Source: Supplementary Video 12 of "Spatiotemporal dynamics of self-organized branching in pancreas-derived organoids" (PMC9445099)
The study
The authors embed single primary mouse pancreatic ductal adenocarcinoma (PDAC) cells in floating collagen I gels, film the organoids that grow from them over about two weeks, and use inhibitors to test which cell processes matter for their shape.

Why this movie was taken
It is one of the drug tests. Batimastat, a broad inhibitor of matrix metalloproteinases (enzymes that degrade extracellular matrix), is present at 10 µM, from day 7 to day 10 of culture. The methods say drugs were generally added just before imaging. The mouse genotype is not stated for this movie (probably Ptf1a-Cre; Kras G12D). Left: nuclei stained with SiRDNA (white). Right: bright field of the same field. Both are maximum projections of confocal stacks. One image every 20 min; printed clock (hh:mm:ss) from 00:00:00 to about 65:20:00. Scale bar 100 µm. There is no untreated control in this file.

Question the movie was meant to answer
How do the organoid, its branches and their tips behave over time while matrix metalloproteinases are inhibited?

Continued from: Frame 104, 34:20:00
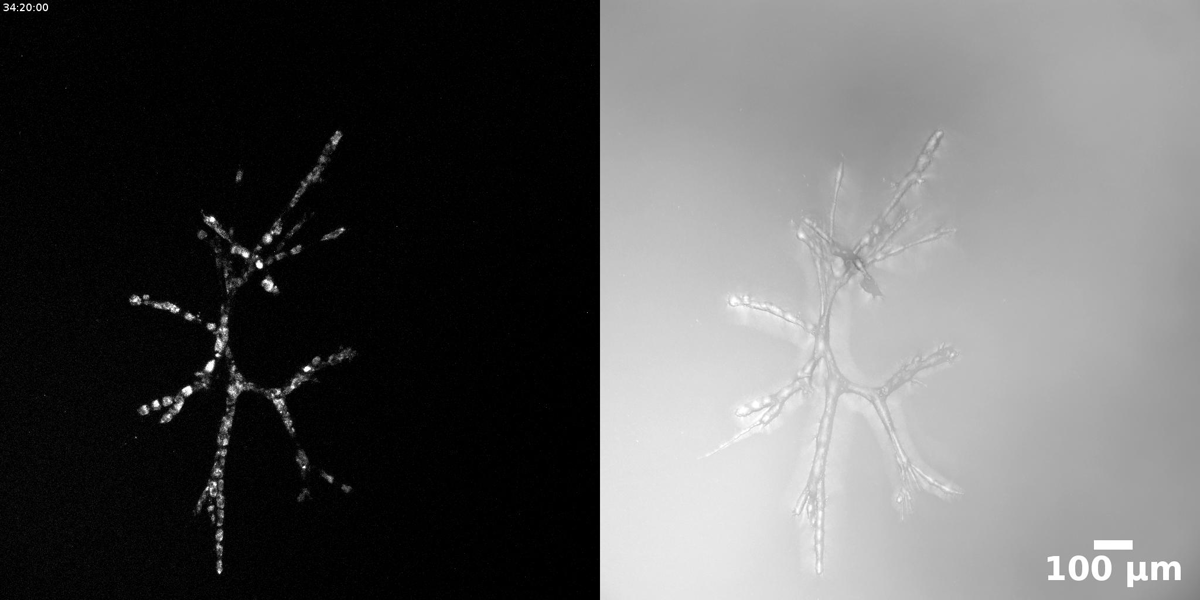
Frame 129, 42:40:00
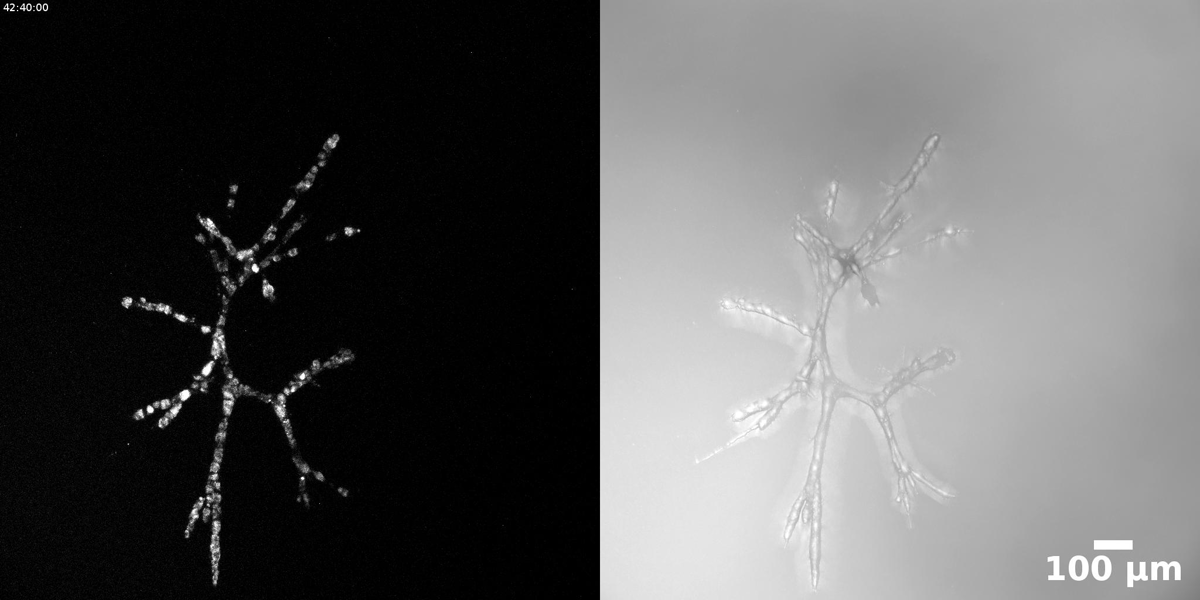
Cells of the main lower branch reinvade ground they had recently given up. Allowing for a gel drift of 10-15 µm, the side fork, which had just withdrawn, re-extends about 50 µm as a file of nuclei, fastest between 37:00 and 38:40, while the main tip regains perhaps 20 µm. Rapid nuclear entry here fits reuse of an existing track, needing little new collagen cutting, although the fork's far end may go beyond its former reach.

At the upper hub, the leading nucleus of the right-hand process first slips back about 20 µm, then travels outward after 37:00 for a net gain of 40-50 µm, now beyond its starting position. It ends compact and separated from the next nucleus, with its link to the hub hard to see. On the upper thin branch, a nucleus that had withdrawn to the hub sets out again and travels about 120 µm outward, fastest between about 36:00 and 42:00, until it sits just behind the tip nucleus. The tip meanwhile retracts about 40 µm, mostly after 38:40, as its cells shorten and thicken. The pair there therefore comes from a follower catching up, not from division, along a track that already existed.

The lower left probe persists without a visible nucleus, and the newer lower right sprout holds, so not every opened path leads to further invasion.

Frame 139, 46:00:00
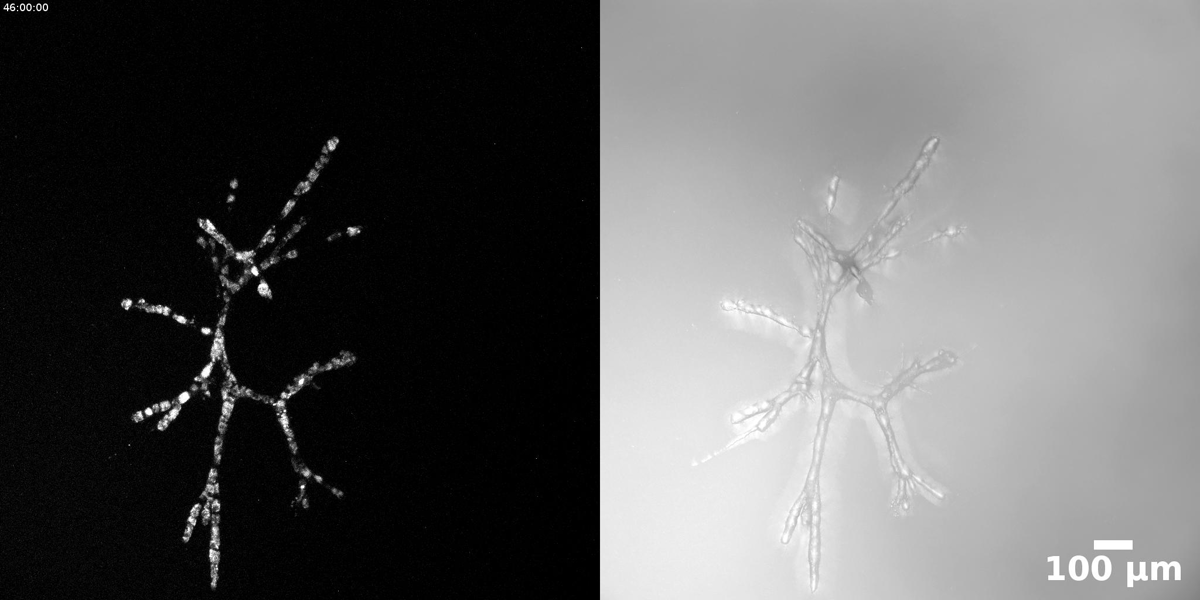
The organoid makes no major new invasion over these 3 h 20 min. Its cells adjust length along existing branches, which fits contraction and adhesion still working under batimastat while net gain stays small. The upper thin branch reverses its recent shortening, its tip nuclei moving outward by about 15 µm. The tip nucleus of the long lower right branch creeps 10-15 µm the other way, so that arm is no longer simply anchored.

Below the upper hub, the blunt process draws its bright nucleus about 10 µm inward and becomes more compact, as local contraction or loss of grip would do. On the main lower branch the side fork gains perhaps 10 µm, while the strand just above it thins between nuclei, so its cells are probably redistributing rather than proliferating.

The separated cell of the right-hand hub process moves only about 10 µm further, still with fine projections. The lower left probe persists without a visible nucleus, so holding a protrusion for hours has not been enough to bring one in.

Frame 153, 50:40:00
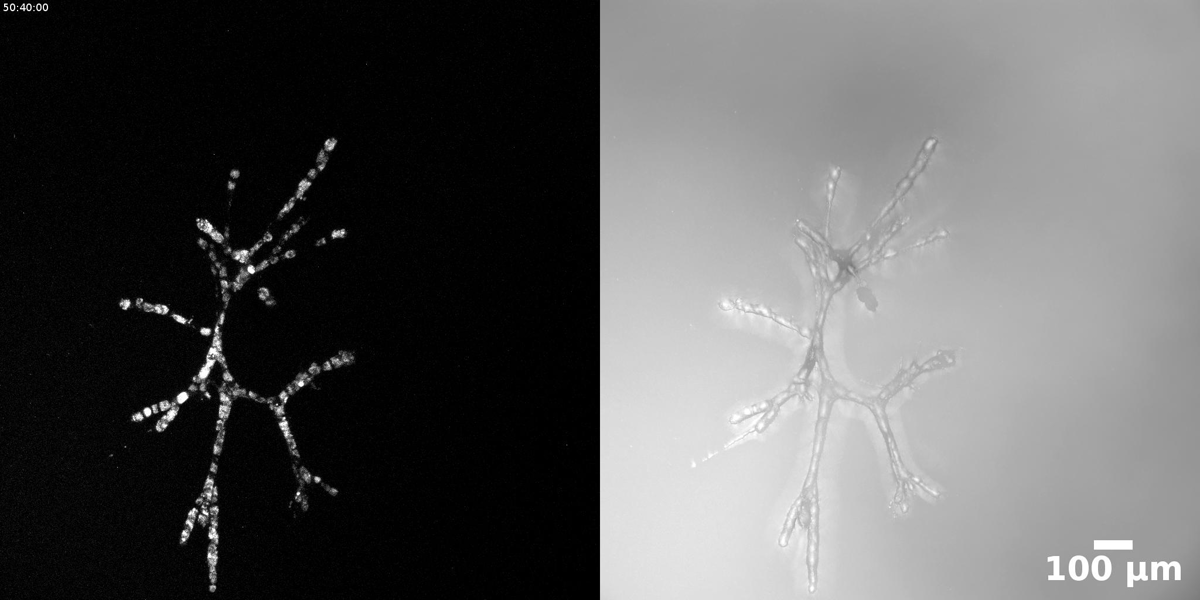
Cells on several branch ends draw back, showing how weakly recent gains are held. On the right-hand hub process, the separated cell reverses, retreating about 30-40 µm fairly steadily as its splayed projections give way to a slimmer outline. The nucleus behind retreats too, which fits lost tip adhesion under continuing contraction. The tip of the long lower right branch, once nearly fixed, slides back another 15 µm toward its followers.

Below the hub, the blunt process shifts its body about 15 µm further out, and its stalk thins, mostly after 48:20, to a fine strand bearing a small bead. The link is stretched but still traceable. Its SiRDNA signal dims from about 47:40 and resolves into a ring-like nucleus beside the smaller, fainter companion seen there since the first day, while other bright nuclei stay bright. Degeneration is possible, but a shift in depth could look similar, and the companion need not be new.

The upper thin branch advances 20-25 µm with both its nuclei, probably re-entering the track it vacated. The lower left probe thins and looks beaded, still without a resolvable nucleus, so it may be failing. Most other branches hold.

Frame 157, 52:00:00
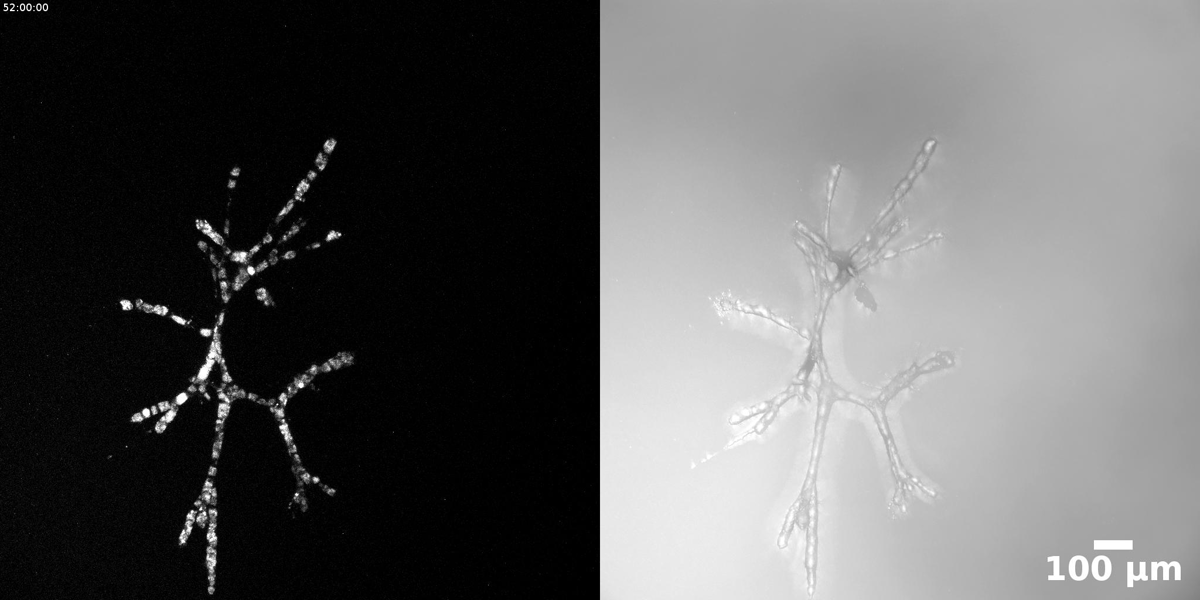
The tip cell of the upper left branch abruptly changes state without taking the branch forward. It is rounded and fairly smooth at 51:00; by 51:20 a scatter of small, discrete particles surrounds it, reaching perhaps 20-30 µm into the collagen, and they then stay almost fixed. The cell's bright refractile outline also fades by 52:00, while SiRDNA shows the leading nucleus almost in place. Separate particles left in the gel fit shedding or blebbing from a stressed or dying cell better than a burst of attached protrusions, though fine connections could be unresolved. Unlike the hub cell that probably died at 21:40, this nucleus has not lastingly condensed or broken up, so death is not established.

On the right-hand hub process, the separated cell retreats another 10-15 µm and stays slim, supporting continued contraction after loss of tip grip. The upper thin branch's tip nuclei edge outward by about 10 µm.

The body below the hub stays nearly stationary on its fine stalk. The lower left probe keeps its length despite its beaded form, so it is not yet collapsing, and still shows no nucleus.

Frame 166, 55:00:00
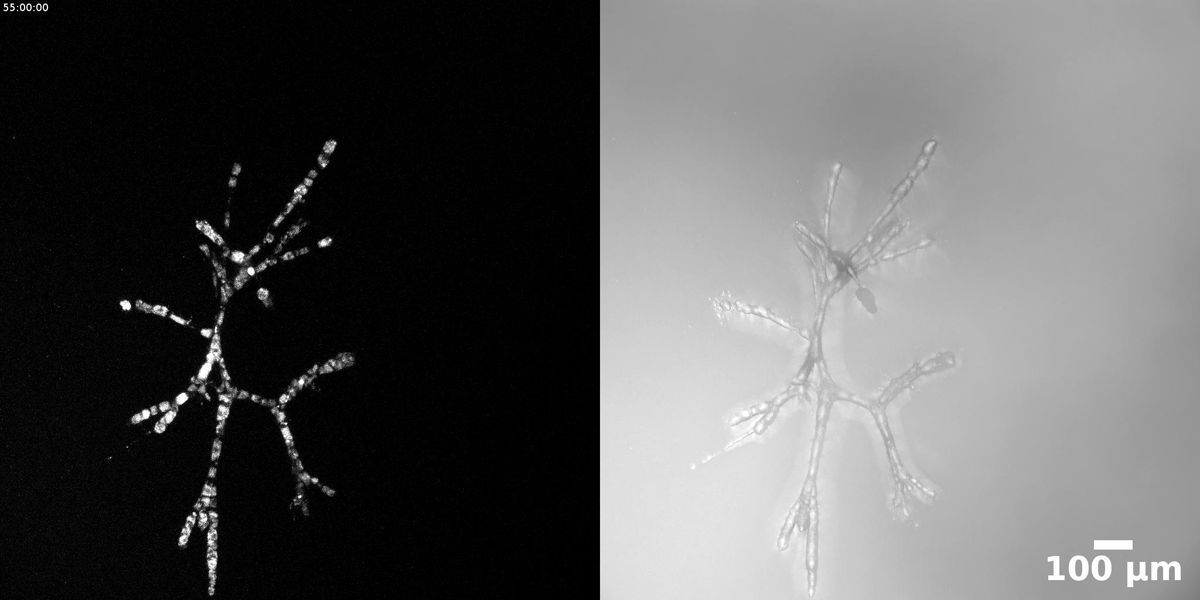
Cells on the right-hand hub process continue their retreat while most of the network holds. The separated tip cell draws back another 25-30 µm, and its nucleus becomes shorter and rounder. That fits contraction shortening a process whose tip has lost its grip, so under batimastat the earlier gain is being given back.

Below the hub, the stalk of the nearly stationary body becomes easier to see, and the body's outline grows smoother and more spindle-shaped. The ring-like nucleus and its smaller companion remain, so a living, tethered pair is likelier than a degenerating one.

At the upper left tip, the particles persist for three hours without outward gain. The tip cell has become dull and dark-rimmed, and its nucleus stays in place and looks brighter, so stress or early death gains weight, without proof. The upper thin branch's tip nucleus advances another 10 µm or so, continuing its recovery.

The lower left probe looks more continuous and holds its length, and SiRDNA shows a faint thread along it. This could be weak background, debris or stretched chromatin; no distinct nucleus is resolved.

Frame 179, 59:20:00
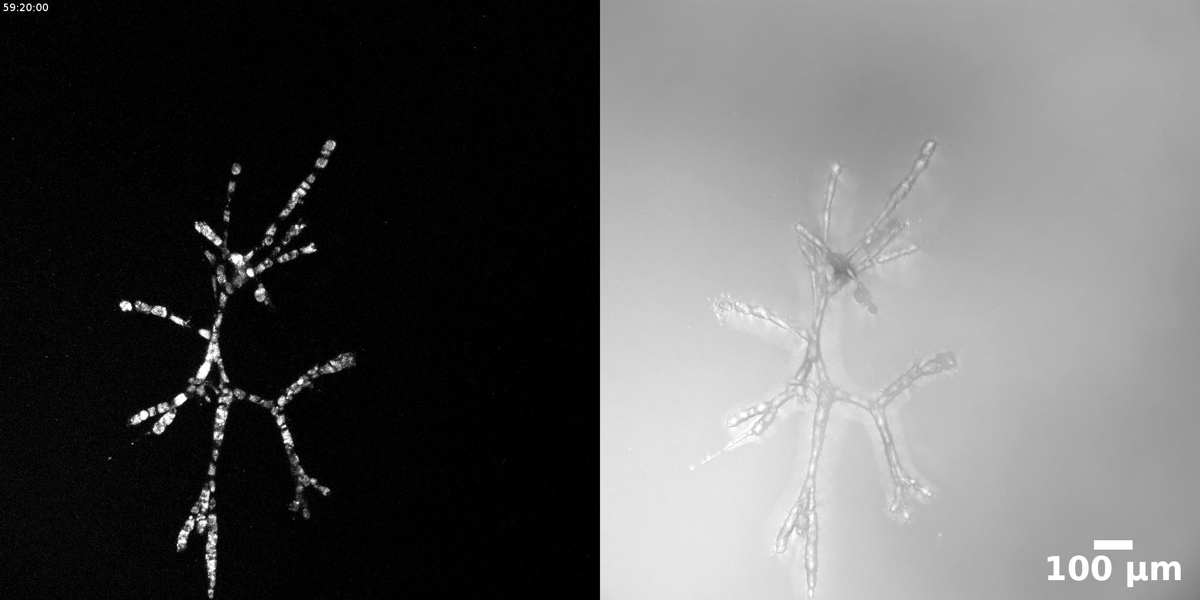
Cells at several ends keep giving back ground while most of the network holds. On the right-hand hub process, the tip cell draws back about another 45 µm at a steady 10 µm per hour, and its end becomes small and irregular rather than re-extending. The lower of the short processes on the hub's upper left also shortens, its leading nucleus shifting roughly 20 µm inward, mostly after 57:20. The tip cell of the long lower right branch retracts about 15 µm more, so the gap to its followers is now closing from the outer side. Sustained contraction after weak tip adhesion could explain all three, so actomyosin force probably still works under batimastat even where gains do not last.

The body below the hub stays in place on its stalk, its outline ragged again while its nucleus remains intact, which fits a living, anchored cell.

The upper left tip keeps its particles, and its leading nucleus neither advances nor fragments over more than four further hours, so rapid breakdown of the nucleus is not seen. The lower left probe holds its length, but its faint SiRDNA thread largely fades, making a stretched nucleus less likely than debris or background.

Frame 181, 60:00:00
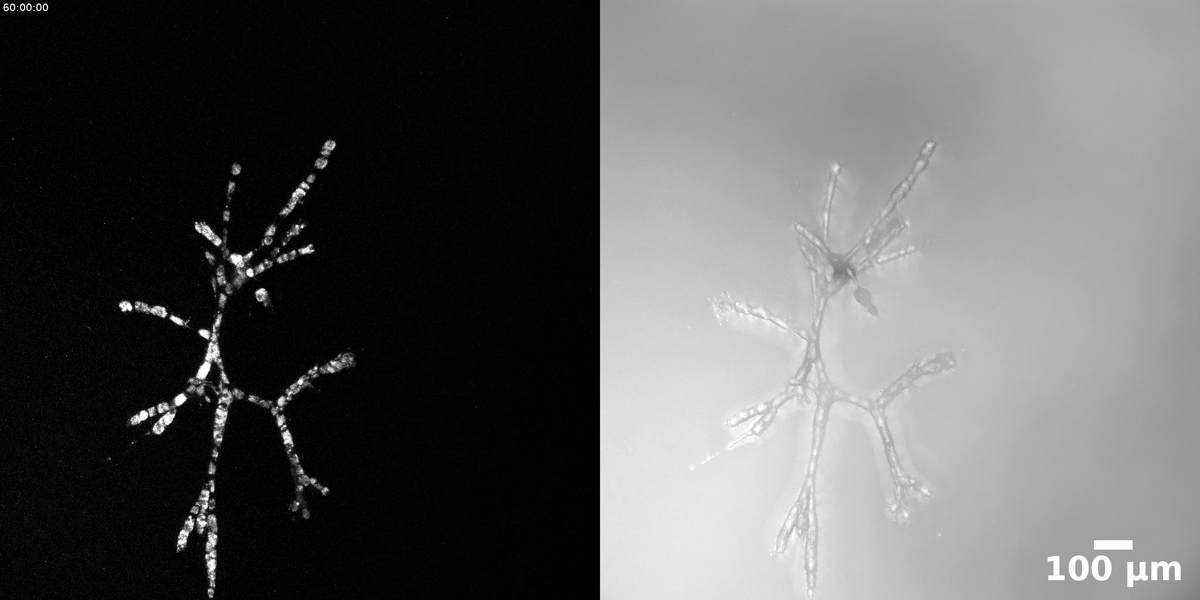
The organoid's cells essentially hold their positions over these 40 minutes, with no new branch and no measurable tip advance. This quiet interval fits a network kept in place by existing adhesions and tension. It is too short to tell a block of invasion by batimastat from an ordinary pause between steps of migration.

The tip cell of the right-hand hub process shifts inward by about 5-10 µm. At its earlier pace of roughly 10 µm per hour that is what 40 minutes should give, so its retreat goes on unchanged, with no sign that the cell has regained grip. The body below the hub keeps its intact nucleus and its place, changing only in outline.

The lower left probe's far end stays fixed while its shaft remains beaded, perhaps slightly more interrupted, still without a distinct nucleus. An anchored but thinning process could look like this, as could remnants left in the collagen, so its persistence no longer shows by itself that the process is alive. The upper left tip keeps its particles, with its leading nucleus intact and in place.

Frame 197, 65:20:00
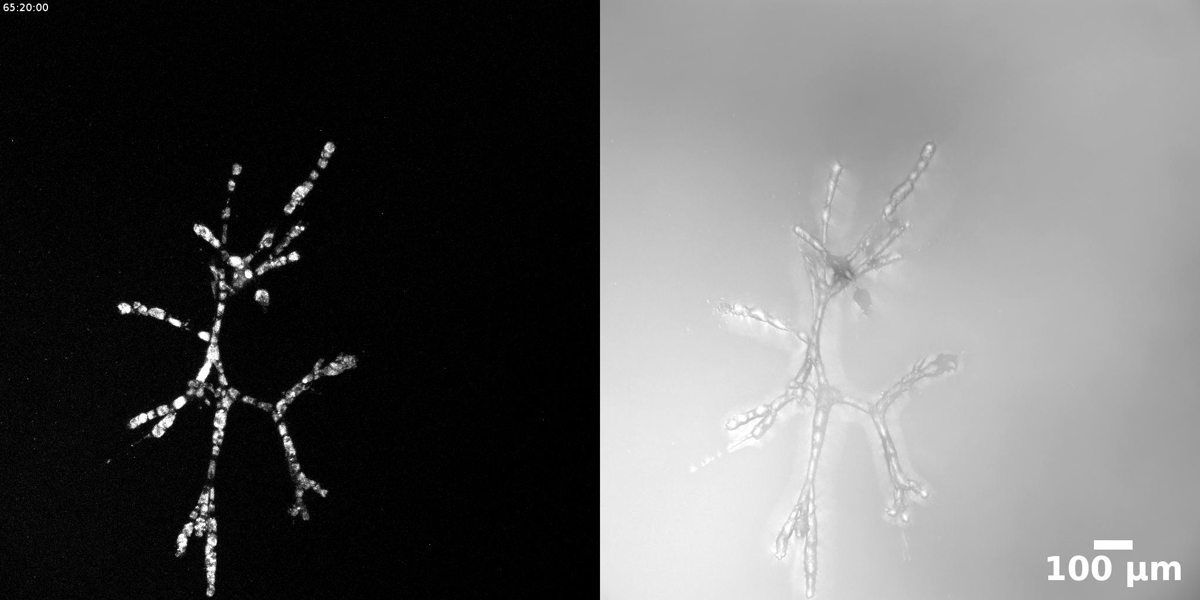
Cells on the right-hand hub process continue their steady retreat: the tip cell draws back about 40 µm at the same pace as before, so contraction is still winning over tip adhesion. On the long upper right branch, the cells nearest the hub move slightly inward while the outer file holds, widening a gap between nuclei. The branch still looks continuous there, so this is probably redistribution under tension, not breakage.

Cells at the end of the lower right sprout still explore. A fine process becomes visible from about 62:40 and reaches perhaps 80 µm into the collagen by the end, with no SiRDNA-stained nucleus in it. The lower left probe ends as separated beads, so remnants of a failed protrusion are now likelier than a living one.

By now most branch ends are blunt and crowded with nuclei, where they had been tapered and single-file. In human mammary organoids, blocking MMPs stopped tip advance while tension and proliferation went on, and branches thickened (PMC8115695), which fits. Yet pancreatic organoids also lose spiky tips, retract and thicken at about days 9-12 without such a drug (PMC11269295). Without a control, the drug's contribution remains unproven.

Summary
Pancreatic tumour cells in collagen extend branches by protruding, gripping fibres and pulling cell bodies and nuclei forward. Metalloproteinases normally help open space for nuclei. Here the already branched organoid kept its basic architecture under batimastat, and its end-to-end span stayed near 1.2 mm.

Some branches advanced early, most clearly the right side-branch, which gained about 100 µm in eight hours, and the main lower branch, which pulled its leading nucleus forward around 08:00-08:40. Cells divided in at least four places before 09:30. The main lower branch then lost its gain (18:00-26:00), and the lower left branch sent out, partly withdrew and re-extended a probe in which no nucleus was resolved. Nuclei kept shuttling along existing tracks: they refilled the long lower right branch by 26:00, left and re-entered the upper thin branch (24:00-42:40), and went out and back in the lower fork. A nucleus-bearing sprout appeared at about 28:00. One hub cell probably died at 21:40. Late changes were mainly retreats, including the right-hand hub process at about 10 µm per hour after 48:00 and the tip of the long lower right branch. By 65:20 most tips were blunt and the branches thicker.

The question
The movie partly answers it. With batimastat present, the organoid persists for 65 hours without collapsing or becoming a sphere. Its branches mostly survive, many thicken, and its tips keep probing, pausing and retracting. Overall length gain is small and uneven (00:00 versus 65:20), but invasion is not abolished: the right side-branch ends roughly 160-190 µm longer, about 100 µm of it by 08:00, and a new sprout appears (34:20). The lower left probe (34:20, 52:00, 65:20) shows protrusion without visible nuclear entry. In human mammary organoids, an MMP inhibitor arrested tip invasion while filopodia, tension and proliferation continued and branches thickened (PMC8115695), much as here. The movie cannot show that batimastat caused the limited gain, because there is no matched untreated control, no pre-drug interval, and no measure of collagen cutting. Untreated pancreatic organoids also lose spiky tips, retract and thicken at about days 9-12 (PMC11269295), which overlaps the end of this recording.

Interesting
1. The lower left probe persisted for tens of hours without a resolved nucleus, then broke into beads. Pores may have excluded the nucleus, leaving an unsupported process to degenerate. Confidence is high for the sequence, low for the cause. Combine membrane and nuclear reporters with collagen reflection imaging, and compare pore sizes with and without drug.

2. Files of nuclei became roughly 1.3 to 2 times wider in most branches while most tips stalled. Division without room to extend could pack cells in, but the divisions resolved were early, and followers also arrived from behind. Confidence is moderate, since accumulating SiRDNA stain reveals more nuclei over time. Use H2B-labelled cells to count divisions and arrivals, with proliferation blocked in parallel.

3. Followers on the lower right branch made a sprout instead of closing the gap to the tip cells, which stayed put and later slid back. Displaced fibres or an older gap could have offered an easier route. Confidence is high for the sprout, low for the mechanism. Image collagen and a cleavage marker, then inhibit contractility under batimastat.

